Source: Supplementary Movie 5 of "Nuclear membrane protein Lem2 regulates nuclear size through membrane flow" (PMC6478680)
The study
The authors ask whether inner nuclear membrane proteins help set the size of the nucleus relative to the cell in the fission yeast Schizosaccharomyces pombe. They compare wild type cells with mutants, including cells lacking the inner nuclear membrane protein Lem2 (lem2∆), and perturb membrane synthesis or nucleocytoplasmic transport.

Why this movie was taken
It is one of a set of four (wild type and lem2∆, each with and without drug). This one shows wild type cells treated with 10 µg/ml cerulenin, an inhibitor of fatty acid synthetase that reduces membrane availability. Cells are at 32 °C. Single panel, grayscale: Cut11-GFP, a nuclear envelope marker, shown as a maximum intensity projection of z-sections; cell outlines are not shown as a separate channel. One frame every 5 min, 0 to 150 min; cerulenin was added at -2 min. Played at 6 frames per second. No clock is printed. Scale bar 10 µm. The green line at the right edge is not explained.

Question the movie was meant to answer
What happens, if anything, to the size and shape of the nuclear envelope in wild type cells over time in cerulenin?

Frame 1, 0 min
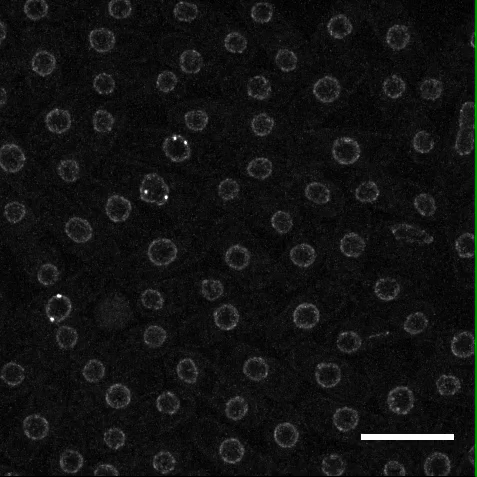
These fission yeast nuclei are outlined by Cut11-GFP, a membrane protein of nuclear pore complexes that also gathers at spindle pole bodies when they insert into the envelope for mitosis. The envelope is continuous with the ER, so its growth draws on newly made lipid. In *S. pombe* the nucleus normally enlarges in proportion to the cell. Mitosis is closed: the envelope stays largely intact while the spindle elongates inside it, and splitting one sphere into two of the same total volume takes about a quarter more surface. Cerulenin blocks fatty acid synthesis, so the experiment asks how growing and dividing nuclei cope when membrane becomes limiting.

Two minutes after the drug, the population looks like an untreated, asynchronous culture. Most cells are in interphase, with round, closed envelopes roughly 2–3 µm across and finely punctate with pores; the size range probably reflects different cell-cycle stages. Three nuclei carry paired bright Cut11 foci, marking early mitosis; in one the foci sit at opposite sides, as expected of a short spindle spanning the nucleus. One nucleus cut by the field edge is elongated, consistent with anaphase, and a thin strand between two small nuclei is probably the last envelope bridge joining daughters. Another elongated nucleus is dim, tapered and irregular, without a waist, so it is more likely abnormal than dividing. This is effectively the baseline, since existing lipid should still be available.

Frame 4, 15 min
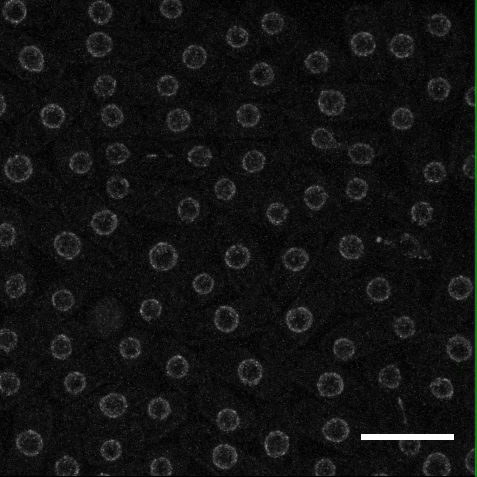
Nuclear division is still running normally 17 minutes into cerulenin, so these cells evidently have enough membrane to split a nucleus, probably drawn from existing ER. All three nuclei with paired Cut11 foci at the start have divided, and two more gained foci by 5 min and followed. Each lost its foci as the envelope stretched into a dumbbell, consistent with Cut11 leaving the spindle pole bodies in anaphase. Spindle elongation then drew the neck into a thin strand between two similar-sized daughters. The strands disappear within about 5 minutes, as daughters round up; one pair is still joined by a neck, and two others have strand remnants between them.

Interphase envelopes remain round and closed, with no clear change in size. The irregular nucleus has not divided and is now dim and broken in outline, with a detached Cut11 punctum, so it probably belongs to an unhealthy cell. No nucleus carries paired foci now, but with so few mitoses that could be chance.

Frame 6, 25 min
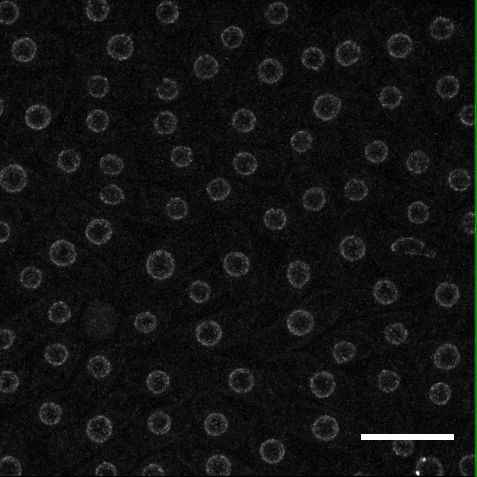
The last anaphase pair has finished separating. Its neck thinned to a few Cut11-bearing remnants by 20 min and was gone by 25 min, leaving two round daughters of similar size; the two other strand remnants had already vanished by 20 min. The envelope reseals and the daughters relax to spheres, so remodelling after mitosis still works 27 minutes into cerulenin.

Cells are also still entering mitosis. A large nucleus at the edge of the field gained Cut11 foci, one weak at 20 min and two bright by 25 min, as its spindle pole bodies presumably insert into the envelope. The lack of foci at 15 min was therefore a gap between mitoses, not a block to entry. This nucleus will begin its expansion with less new lipid.

Interphase envelopes remain round and, followed one by one, most have widened slightly since the start, by less than 0.1 µm, so growth has not been shut off at once. The irregular nucleus now shows a mostly continuous, elongated outline with a tail; it remains abnormal and undivided.

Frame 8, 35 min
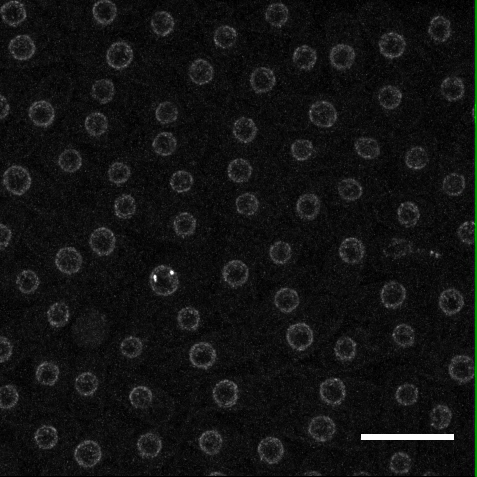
A second large nucleus is now entering mitosis, so 37 minutes of cerulenin has not stopped cells from committing to division. Its envelope had no foci at 25 min. By 30 min it carried a single short bar of Cut11, probably two spindle pole bodies still side by side, and by 35 min two bright foci sat about 2 µm apart. That separation fits a short intranuclear spindle assembling and pushing the poles apart. The envelope is still round, as this stage needs little extra membrane; the demand comes in anaphase, when the spindle elongates. This nucleus becomes the test case, because the one that gained foci at 25 min has drifted out of the field and its outcome is unknown.

Interphase envelopes remain round and closed. Single nuclei followed from the start have slowly enlarged, by roughly 0.25 µm in diameter per hour, so ordinary nuclear growth still finds membrane. The irregular nucleus has deteriorated again, to a faint outline with a few detached Cut11 puncta, which strengthens the reading that this cell is unhealthy.

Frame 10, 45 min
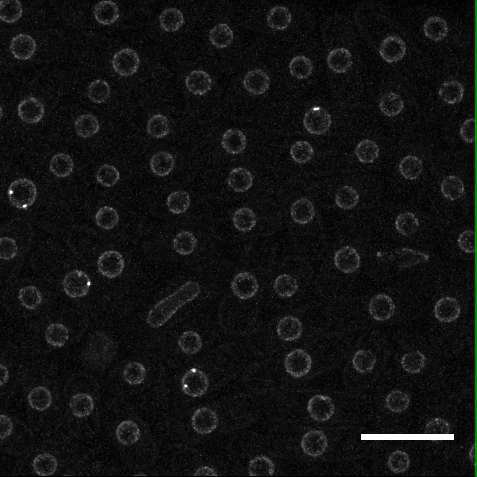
The test nucleus has entered anaphase and is elongating 47 minutes into cerulenin, so reduced lipid synthesis has not yet stopped its spindle from stretching the envelope. Its Cut11 foci were gone by 40 min, when the envelope was an oval about 5 µm long. By 45 min it is a rod about 7 µm long and under 2 µm wide. Treated as a capsule, the rod has roughly the starting volume but about a quarter more surface, so extra membrane probably came from existing ER, although smoothing of wrinkles could contribute. Unlike the earlier dumbbells, it has no neck yet; that could be a brief intermediate or a sign of limited membrane, and its next steps will tell.

Mitotic entry continues. Two large nuclei went from closely spaced foci or a short bar at 40 min to foci about 2 µm apart, a third gained a bar, and a fourth has one bright focus and a weaker patch. Interphase envelopes remain round; the irregular nucleus again shows a tapered outline.

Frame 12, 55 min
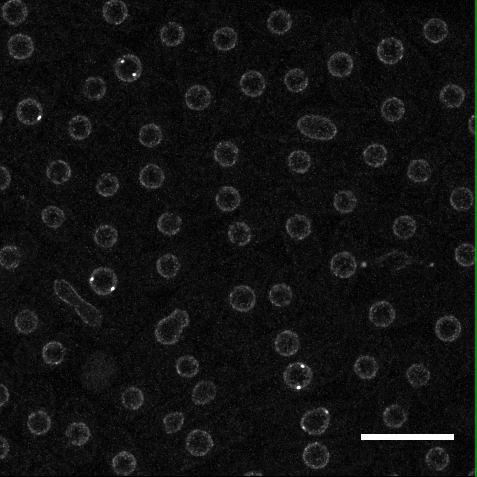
Nuclear division has now gone wrong in one cell, the first sign in this movie that the envelope may not keep up with the spindle. The test nucleus retracted before splitting: its 7 µm rod shortened to about 5.5 µm by 50 min and is now about 4.5 µm, a large lobe with a small one attached. The unlabelled spindle probably buckled or collapsed against an envelope too short of membrane to form two spheres, so the envelope relaxed toward less surface. A primary spindle fault is also possible. In other work on *S. pombe*, a different inhibitor of fatty acid synthase made anaphase spindles bend and buckle, and a few cells produced large and small daughters (PMC4813296).

The shortage is not yet uniform. The two nuclei with well-separated foci at 45 min were elongated at 50 min and have now divided: one gave a somewhat smaller and a larger daughter, while the other's second daughter is cut by the field edge, so its symmetry cannot be judged yet. A third nucleus is a nearly 7 µm dumbbell, and the one with the bar has become an oval without foci. Several more nuclei have gained foci, so mitotic entry continues, while interphase envelopes remain round.

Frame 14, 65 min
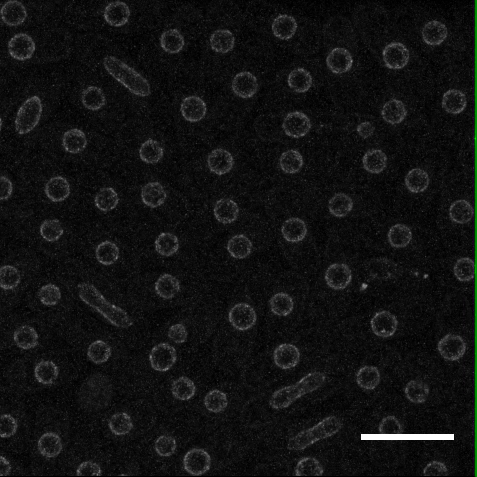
Envelope division is becoming unequal: two nuclei have now split into one large and one small daughter. The test nucleus divided after its retraction: its lobes were still touching at 60 min and now form separate rounded nuclei about 2.9 and 2 µm across, only 3 µm apart, so its spindle probably failed to keep them apart. A second nucleus was a nearly symmetric 7 µm dumbbell at 60 min, yet its daughters are similarly mismatched though well separated, so asymmetry can arise late, without full retraction. Unequal spheres need slightly less membrane than equal ones. Under tension, nucleoplasm probably squeezes through the neck from the smaller lobe into the larger, amplifying any initial difference.

The effect still varies: the earlier dumbbell gave two nearly equal daughters. Five more nuclei have lost their Cut11 foci and are elongating, four already about 6–7 µm long, so spindles still stretch envelopes. Interphase nuclei remain round.

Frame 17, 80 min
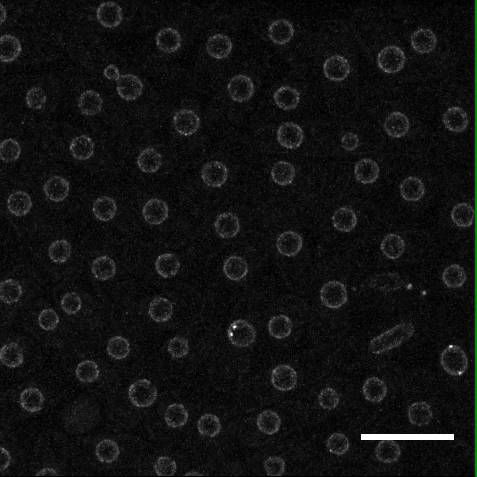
Limited membrane again seems to turn spindle elongation into a collapse followed by unequal division. One rod nucleus, about 6 µm long at 65 min, shortened to about 5 µm by 70 min and to a compact, lobed body by 75 min. It is now two touching spheres about 1.7 and 2.9 µm across, so one holds roughly five times the volume of the other. This repeats the test nucleus's retraction, probably because the unlabelled spindle buckled under envelope tension.

The other four elongating nuclei split without retracting, three by 70 min and the last by 80 min, giving equal or only mildly unequal daughters; membrane reserve probably varies between cells. The test nucleus's daughters stay mismatched but have moved from 3 to about 6 µm apart, presumably through cytoplasmic forces acting after division.

Cells still enter mitosis: one new nucleus has lost its foci and reached about 5 µm, one has foci at opposite poles, and one has just gained a pair.

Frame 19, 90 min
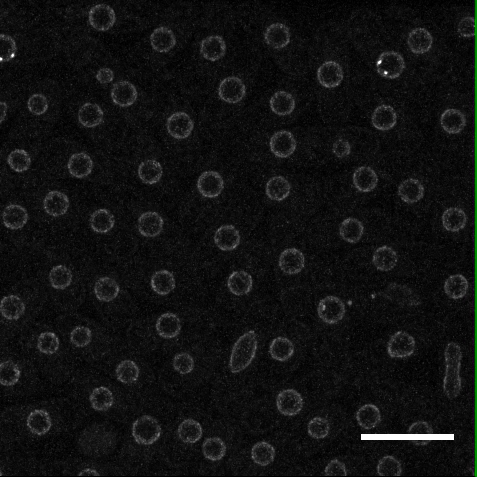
Another anaphase has collapsed, this time pulling the envelope back into one body. The nucleus that was a 5–6 µm rod at 80 min was pinched into unequal lobes at 85 min and is now a single, slightly angular nucleus about 3 µm across. This is the third such retraction, and probably again reflects a spindle giving way under envelope tension. Whether this nucleus stays undivided or pinches off a small daughter, as the earlier two did, is still open. The previous collapsed nucleus has completed its split: its 1.8 and 2.8 µm daughters now stand apart.

Spindles still form and push. One nucleus lost its polar foci by 85 min and is a 6 µm rod with a shallow waist. Another went from paired foci to opposite poles, then to a lemon shape about 5 µm long. Its pointed ends suggest force concentrated at the spindle poles against a taut envelope.

Two more nuclei have just gained paired foci, so mitotic entry persists. Interphase nuclei remain round.

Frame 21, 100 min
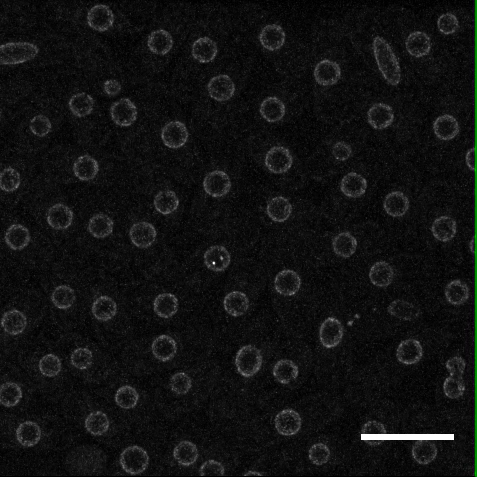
Spindle elongation is now failing in one anaphase after another. The lemon-shaped nucleus stayed a 5 µm tapered rod at 95 min, then retracted to a single oval about 3.5 µm long. The rod with the shallow waist curved like a banana at 95 min and is now two touching lobes, about 2 and 2.3 µm across. That bend is the best evidence so far for a spindle buckling inside an envelope that cannot lengthen, though the spindle itself is unlabelled. The lobes are only mildly unequal, so retraction does not always give a strong size mismatch. The nucleus that collapsed by 90 min has rounded up and is still undivided.

Earlier mitotic steps persist. Both nuclei with paired foci at 90 min have lost them and elongated, one to a pointed shape nearly 6 µm long. A third separated its foci to opposite poles by 95 min and is now oval without them, and another has just gained a pair. Membrane shortage therefore seems to act mainly at envelope expansion. Interphase nuclei remain round.

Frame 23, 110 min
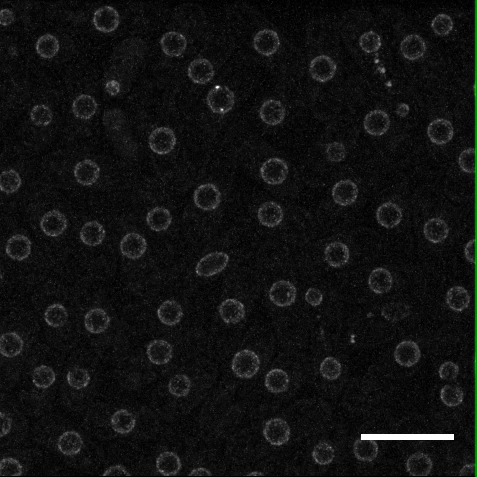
Anaphase can still go to completion under cerulenin, but retraction is not needed for a strong mismatch. The pointed nucleus was a strand of Cut11 puncta between two bodies by 105 min, and its daughters are now about 2.3 and 1.4 µm across, a roughly fourfold volume difference. Nucleoplasm probably drained through the thinning neck into the larger daughter. One oval split into milder 1.8 and 2.3 µm daughters, and the bent nucleus's lobes have separated. The retracted lemon-shaped nucleus has rounded up undivided.

One unequal division has probably ended in death. The 2.8 µm daughter from the second collapse was irregular at 105 min and has now lost its outline, while the 1.8 µm sister is compact and bright. Two hazy, cell-shaped bodies appeared within these 5 minutes, one where the larger daughter lay and the other enclosing the compact sister. That suggests the cell had septated and both halves are dying, with dispersed Cut11-GFP or autofluorescence.

Mitotic entry continues: one nucleus went from a single focus to opposite poles, and another lost its polar foci and is elongating. Other interphase nuclei remain round.

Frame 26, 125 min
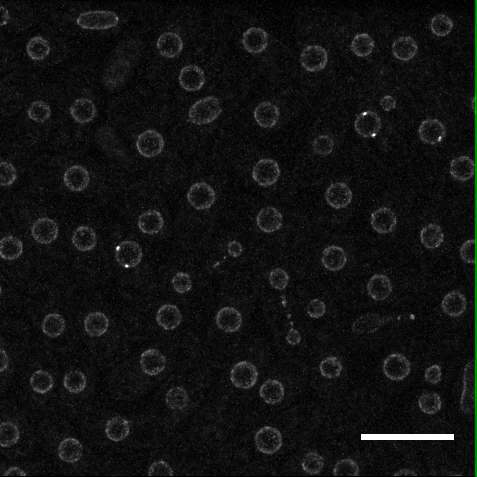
Envelope expansion remains the weak step, but its failure takes two forms in different cells. The nucleus with opposed Cut11 foci at 110 min became a 5 µm tapered spindle shape by 115 min, barely lengthened by 120 min, and has retracted into a broad oval about 3.5–4 µm long, probably because its spindle gave way against a taut envelope. The oval seen elongating at 110 min instead split within 5 minutes, leaving daughters about 2.1 and 1.5 µm across. Another went from foci at 115 min to a rod at 120 min and a similarly unequal pair now, its daughters still linked by Cut11 beads. Anaphase speed is therefore preserved when the spindle holds; equal partition is not.

Mitotic entry is still frequent: one nucleus has progressed from paired foci to a 4.5 µm rod, two have separated foci, and a third has gained one.

The compact sister from the second collapse faded away by 125 min, supporting death of that cell or pair. Interphase nuclei remain round.

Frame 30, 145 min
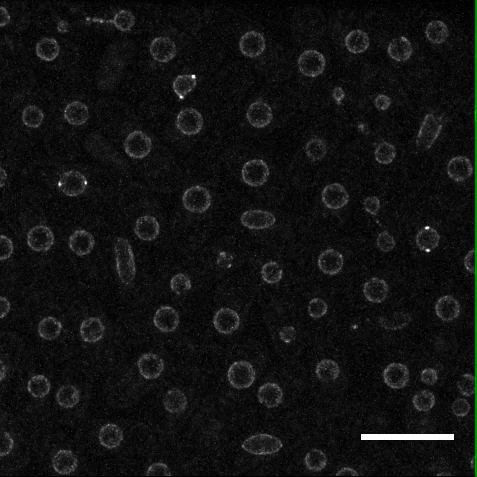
Membrane-limited nuclei still divide unequally, and one daughter has lost volume after separating into its own body. The nucleus with opposed Cut11 foci at 125 min became a rod by 130 min and two bodies about 1.9 and 2.25 µm across by 135 min. By 140 min the smaller had shrunk to about 1.35 µm, with Cut11 beads between it and its sister, and it is now a tapered remnant. The sister widened only to about 2.35 µm, which accounts for roughly a third of the lost volume, so nucleoplasm may have drained through the bridge but leakage or export is just as likely. The 4.5 µm rod also split very unequally, and its beaded strand has persisted for 10 minutes, longer than the early ones.

Retraction continues too. A rod more than 5 µm long at 125 min, at the field edge, shortened to a broad oval by 135 min, pinched into two lobes by 140 min and is now two nuclei lying against each other.

Expansion speed varies. One nucleus went from opposed foci to two daughters within 5 minutes, whereas two rods have reached only 4–5 µm about 10 minutes after losing their foci. Another has kept its foci for 15 minutes, its envelope drawn into points there, suggesting delay before anaphase with the spindle pushing outward.

The retracted broad oval has rounded up undivided, and one small daughter is now ragged. New nuclei still gain foci.

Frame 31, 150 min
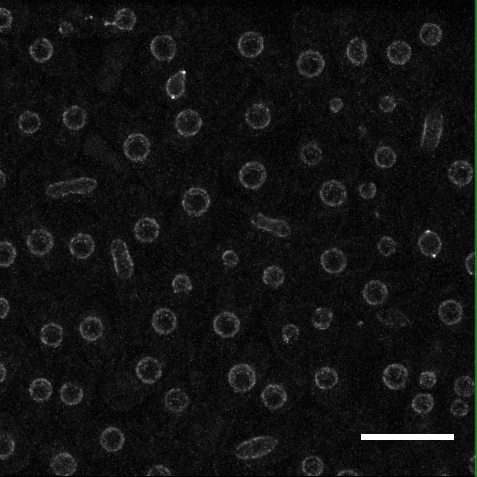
Envelope expansion is still the weak step at the end of the movie, 152 minutes into cerulenin, although spindles continue to push. One nucleus went from opposed Cut11 foci to a curved rod about 5.5 µm long in 5 minutes. An oval without foci became bent and unequal-ended at just over 4 µm, while another rod shortened slightly to about 4.5 µm; whether they will divide is unknown. Two nuclei retain foci, now about 3 µm apart; one has kept them for 20 minutes. Its envelope has narrowed and is drawn toward its poles, which fits a spindle pushing before Cut11 leaves them.

Resealing still works. The long-lived beaded strand has broken into a short tail and isolated remnants, and several small daughters have rounded up, including the ragged one, so that was not lasting damage.

Interphase nuclei stay round and do not shrink, but their growth has slowed: followed singly, they widened by about 0.2 µm per hour during the first 75 minutes and by at most about 0.1 µm per hour since 100 min. Over the movie, the shortage showed most strongly when dividing nuclei needed extra surface, producing retraction and unequal daughters.

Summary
In fission yeast the nuclear envelope stays largely closed through mitosis, so the spindle must stretch one nucleus into two. Two equal spheres need about a quarter more surface than one of the same total volume, drawn from the connected ER and new lipid. Until about 25 min in cerulenin, nuclei divided into similar-sized daughters, so existing membrane was probably sufficient. Mitotic entry continued throughout. Failure appeared at expansion: a 7 µm anaphase envelope shortened at 50–55 min, then gave unequal daughters by 65 min. Between 65 and 140 min six others retracted; three then split, whereas three rounded up and were not seen to divide. Some nuclei still divided almost equally, suggesting that reserves differ between cells. Late divisions often produced one small daughter, with or without retraction. One unequal division was followed by the probable death of both daughter cells at 105–125 min. At 150 min several envelopes were elongated or bent, while most interphase nuclei remained round and closed. Spindle buckling and membrane tension are inferred, since neither was labelled or measured; in other work, inhibiting fatty acid synthase made *S. pombe* spindles buckle and occasionally gave large and small daughters (PMC4813296).

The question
Interphase envelopes keep a round shape and do not shrink; typical outer diameter stays near 2.7 µm. Followed singly, interphase nuclei even grow, by about 0.2 µm in diameter per hour over the first 75 min, slowing to 0.1 or less after 100 min. In the study's untreated wild type movie they grow at about 0.3 throughout, although few nuclei could be followed there. Dividing envelopes change most: they retract, bend and give unequal daughters, as in the touching 1.7 and 2.9 µm pair at 80 min, the unequal daughters at 110 min and the bent or elongated nuclei at 150 min. About a dozen divisions in the untreated movie gave similar-sized daughters without visible retraction, which supports attributing these defects to cerulenin. Small nuclei therefore appear mainly through unequal division. Whether nuclei keep pace with cell growth cannot be judged without cell outlines.

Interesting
First, size mismatch can arise late: one daughter shrank from about 1.9 to 1.35 µm between 135 and 140 min, with Cut11 beads between it and its sister. The sister's slight widening accounts for only about a third of the lost volume, so nucleoplasm may drain through the bridge, leak or be exported; my confidence in any one is low. Photobleaching one lobe containing a soluble nuclear GFP, and measuring both volumes, would test exchange and loss.

Second, some retracted nuclei rounded up undivided. They could hold both chromosome sets, or the cell could have been cut by its septum; with another fatty acid synthase inhibitor, separated chromosomes often came back together before septation (PMC4813296). The retraction is clear; its genetic outcome here is unknown. Imaging histone, tubulin and septum markers, then following the next cycle, would tell.

Third, some late nuclei kept Cut11 foci for 15–20 minutes or stayed as rods for 10, whereas others divided within 5. Envelope resistance may slow spindle elongation, or a checkpoint may delay anaphase; fatty acid synthase inhibition prolonged Cut11 at the poles from about 12.5 to 16.5 min in other work (PMC4813296). My confidence is low because few nuclei were followed. Tracking spindle length and securin in drug-treated and control cells, with and without Mad2, would separate these.

